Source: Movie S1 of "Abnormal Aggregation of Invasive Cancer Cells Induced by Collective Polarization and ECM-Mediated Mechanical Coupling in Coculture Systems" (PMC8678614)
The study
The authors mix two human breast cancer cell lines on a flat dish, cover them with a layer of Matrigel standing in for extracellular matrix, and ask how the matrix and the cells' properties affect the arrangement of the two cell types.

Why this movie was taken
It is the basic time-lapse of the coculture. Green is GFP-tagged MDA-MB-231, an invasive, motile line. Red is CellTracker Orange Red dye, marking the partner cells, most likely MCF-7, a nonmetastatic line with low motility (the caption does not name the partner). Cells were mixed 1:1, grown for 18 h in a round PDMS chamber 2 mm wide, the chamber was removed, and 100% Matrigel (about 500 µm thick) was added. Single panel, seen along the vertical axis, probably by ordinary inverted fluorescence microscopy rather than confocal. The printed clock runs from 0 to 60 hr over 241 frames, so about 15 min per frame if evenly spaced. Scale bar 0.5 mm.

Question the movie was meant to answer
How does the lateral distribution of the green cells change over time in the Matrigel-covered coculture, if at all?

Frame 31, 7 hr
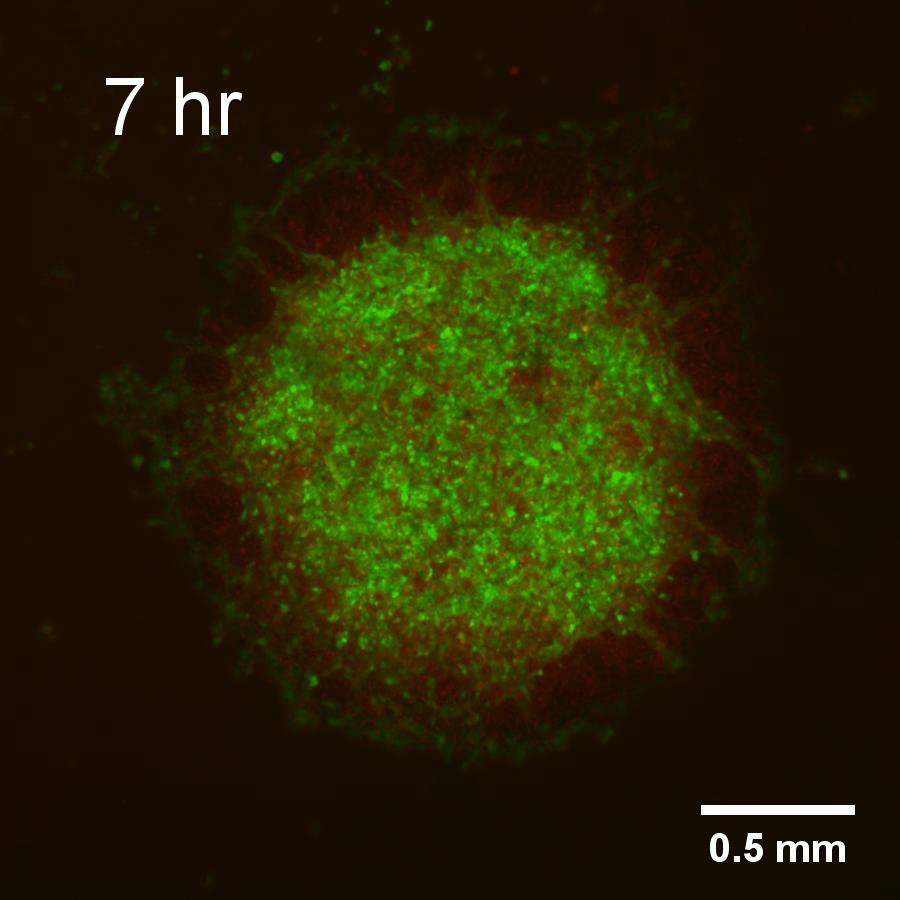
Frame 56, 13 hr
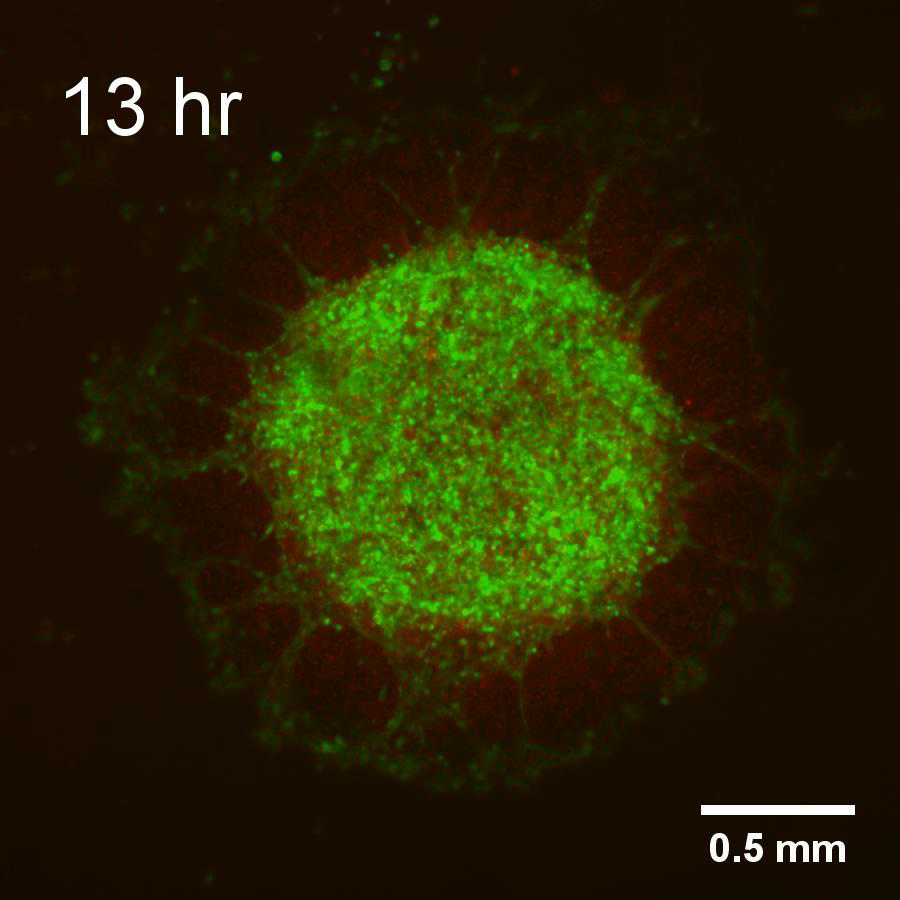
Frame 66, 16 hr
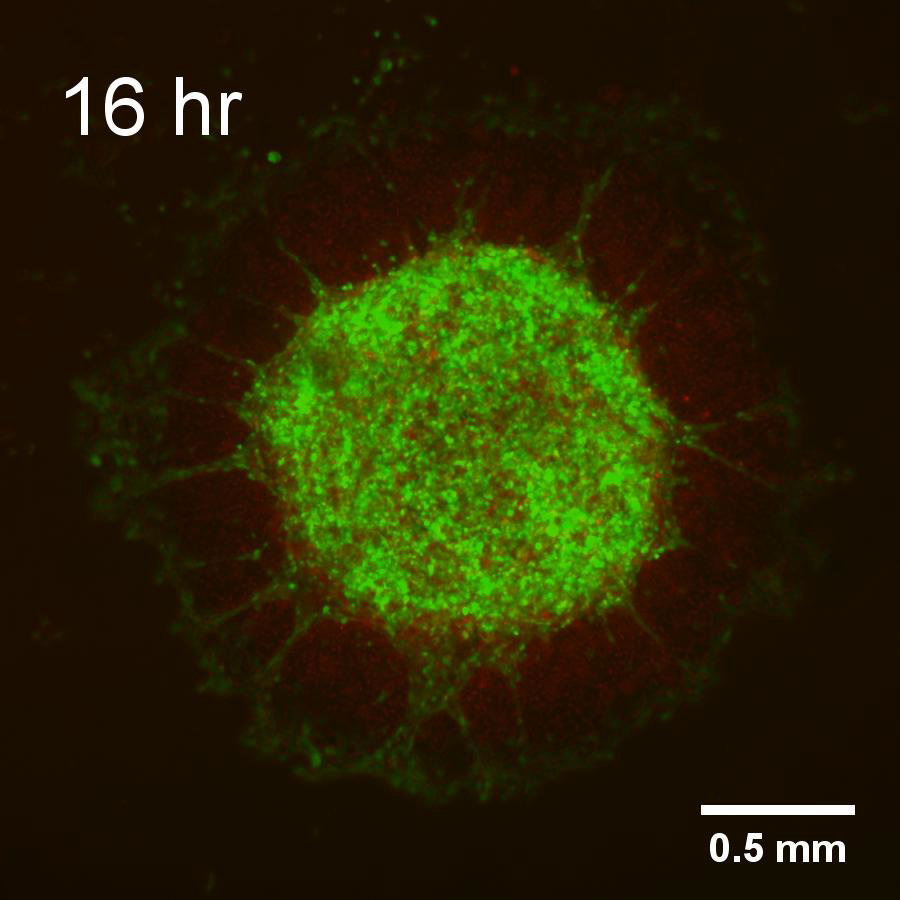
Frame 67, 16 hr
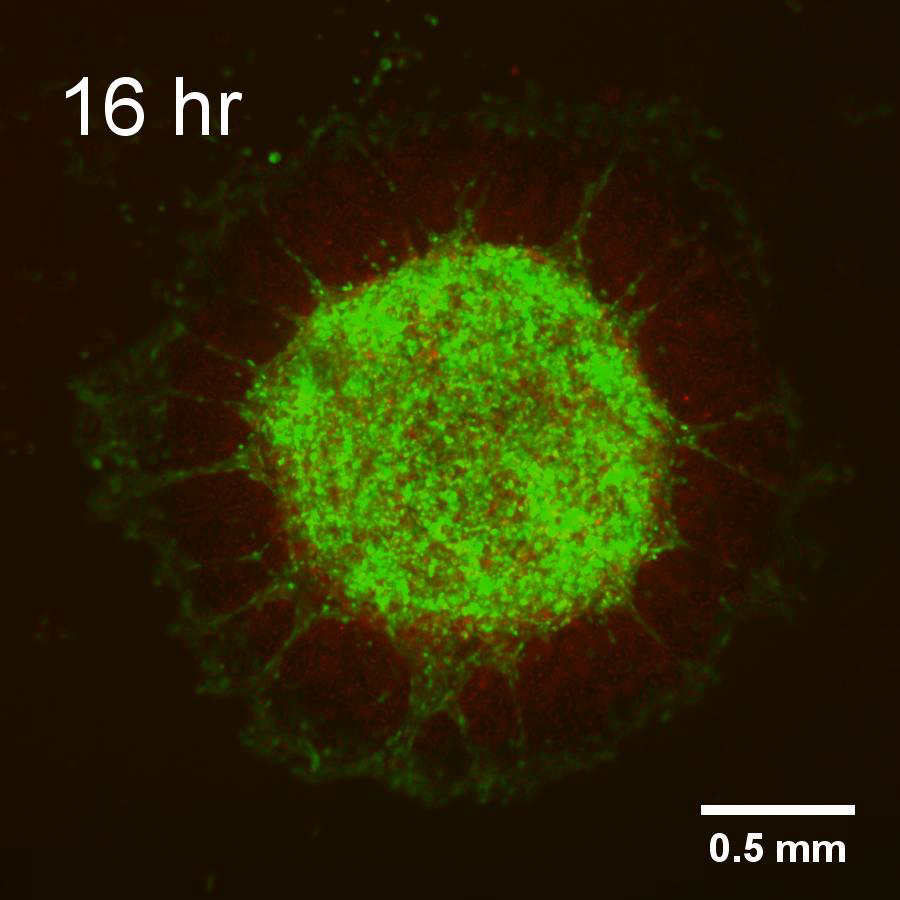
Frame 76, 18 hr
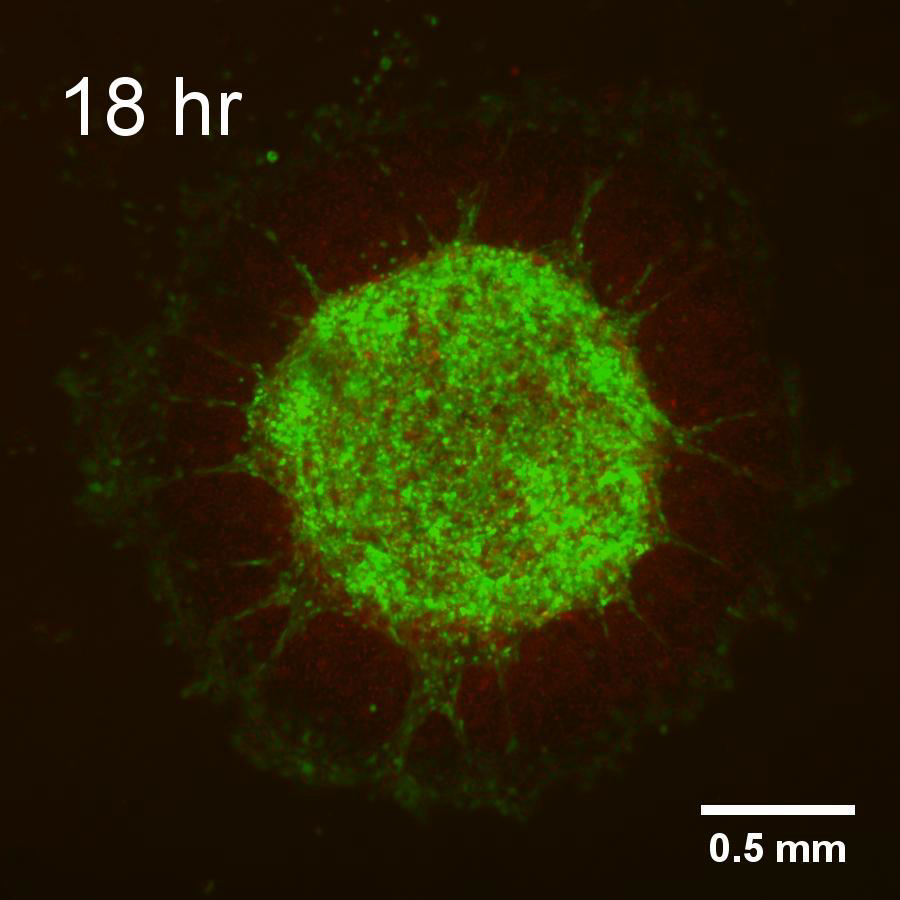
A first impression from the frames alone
MDA-MB-231 cells leave the partner zone in both directions, ending as a core, a nearly empty partner annulus and a fringe with a fairly sharp inner border. Seen: a mixed island becomes a three-zone target. The core shrinks inward and a sparse GFP population spreads outward. The partner annulus between them stays nearly free of GFP except on strands, and the fringe's inner border is round and persists to 60 hr. Random dispersal of motile cells should blur that border and refill the annulus. Inference: the packed partner sheet may exclude MDA-MB-231 cells from the dish (contact inhibition, heterotypic repulsion or occupied adhesion sites), so the same line obeys different rules above, inside and beyond it. The core gathering is what the study asks about. The outer border and the two fates are not explained by the background.

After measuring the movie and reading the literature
Invasive cells stay out of neighbouring cells' ring
In one mixed island of two breast cancer lines under gel, most invasive cells gather in a central clump while others, many of them already at the rim, spread outward. The ring of less mobile cells between them stays nearly free of invasive cells for 60 hours, for reasons the movie does not show.

What could not be settled comes first. Whether the partner sheet causes the empty ring is untested. Tracking had no power: 1 of 85 tracks entered deeper than 12 px, but so did only 0 to 3 of 64-97 at virtual circles inside the fringe. No opened movie removes or changes the partner.

The pattern itself is plain in the one island filmed. The green channel shows a bright core, a dark ring crossed by radial strands and a sparse fringe from 7 to 60 hr. In the 36% of angles free of strands, spots are about fifty times rarer 100-200 µm inside the border than just outside (frames 195-205); with strands included the contrast is three to fivefold. Partner dye lies in the ring.

Two parts of the reading need correction. The fringe did not simply leave the partner zone: at time zero 74 of 87 sectors already have a green rim, 59 with a darker gap behind it. Early flow divides there, inward at about 8 µm/h and outward at about 6 µm/h, so starting position is the simplest account of the two fates. How many fringe cells later came from inside was not counted. And the border is not fixed, moving from about 0.96 to 1.15 mm.

Does the border follow the sheet edge? The evidence is mixed. Dye edges do not correlate with it sector by sector and hardly move while it moves. Corrected dye falls more steeply there than in shuffled controls at frame 236, marginally at 160, and not at 56 or 98. Confocal S3 shows the three zones, and its partner band loses about two thirds of its GFP by 24 hr, but average green on the two sides of the red edge is then equal. Only the arrangement repeats, not the sharpness.

I still favour a cohesive, occupied sheet that few cells enter, passively or by repulsion (0.64 together), because the fringe stays dense right up to the edge for days. Outward bias alone remains possible.

The authors explain the core by cells climbing into the gel and pulling it, and credit MCF-7 with in-plane confinement. A faint ring is visible in Figures 2 and 4 but I found no description of it. The S7 caption includes cells leaving the centre; its plots could not be seen. Exclusion of mesenchymal cancer cells by epithelium is known for HT1080 and HaCaT. This is a new instance of a known kind, with its mechanism open.

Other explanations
1. Active heterotypic repulsion, about 0.22. For: known in HT1080 against HaCaT. Untested here: entries deeper than 12 px within 12 frames (3 h) were 1 of 85 tracks at the border, but 0 of 97, 0 of 94, 0 of 76, 3 of 68, 1 of 68 and 0 of 64 at virtual circles 5-50 px out, so the border is not special by this test.
2. Outward bias alone, about 0.20. For: mean drift is outward in the fringe (0.2 to 0.7 px/h) and outward motion is measured at r 270-420 px in all four windows. In a looser step count, crossings of the border were balanced (130 in, 135 out), with an inward fraction of 0.11 against 0.14-0.17 elsewhere, a weak difference from noisy spots. Against: spots stay dense right up to the border at 47 hr.
3. Gel mechanics or detachment as the main cause, about 0.12. For: the source shows gel drawn inward; strands are radial; block matching gives slight outward motion within the annulus at frames 70-110 (+0.6 px/h), which may be strands or noise. Against: the border persists long after the core has withdrawn.
4. Optical or display artefact, about 0.04. Against: single cells and strands are visible within the annulus and S3 has a partner band with few green cells.
5. E-cadherin-dependent barrier: not scored separately. Figure 4(a3), antibody treated, still shows red cells round the core and faint green beyond; one low-resolution panel, weakly against.

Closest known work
Nearest, opened: PMC6589087 (passages read). HT1080 fibrosarcoma cells segregate from HaCaT epithelial cells; EphB2 or ERK knockdown disrupts it, and colliding fronts show collective repulsion. Same: mesenchymal cancer cells separated from an epithelial population. Differs: other lines, no gel cover, repulsion actually shown. What is left as new: an MDA-MB-231/MCF-7 case under Matrigel, in one island, with an inward core and an outward fringe of the same line either side of a partner ring.
Source PMC8678614 (opened): same experiment, core only in the text.
Abstracts only, not opened: PMC5550979 (Eph/ephrin border sharpening) and PMC5537356 (embryonic boundaries); PMC6590889 (MDA-MB-231 aggregation in Matrigel), a check.

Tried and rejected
Crossing tests: no power, tracks are biased to slow bright cells. Per-sector dye-edge match: no correlation. Aligned dye slope: null at frames 56 and 98, marginal at 160, positive at 236. S3 inside v outside green: equal at 24 hr. First border script printed nothing. Circular radial means blur the border. By eye, frames 160-193, one crop: cells line up along the edge, no mass entry; anecdotal. Three literature searches gave mostly unrelated papers, so absence from print is not established.

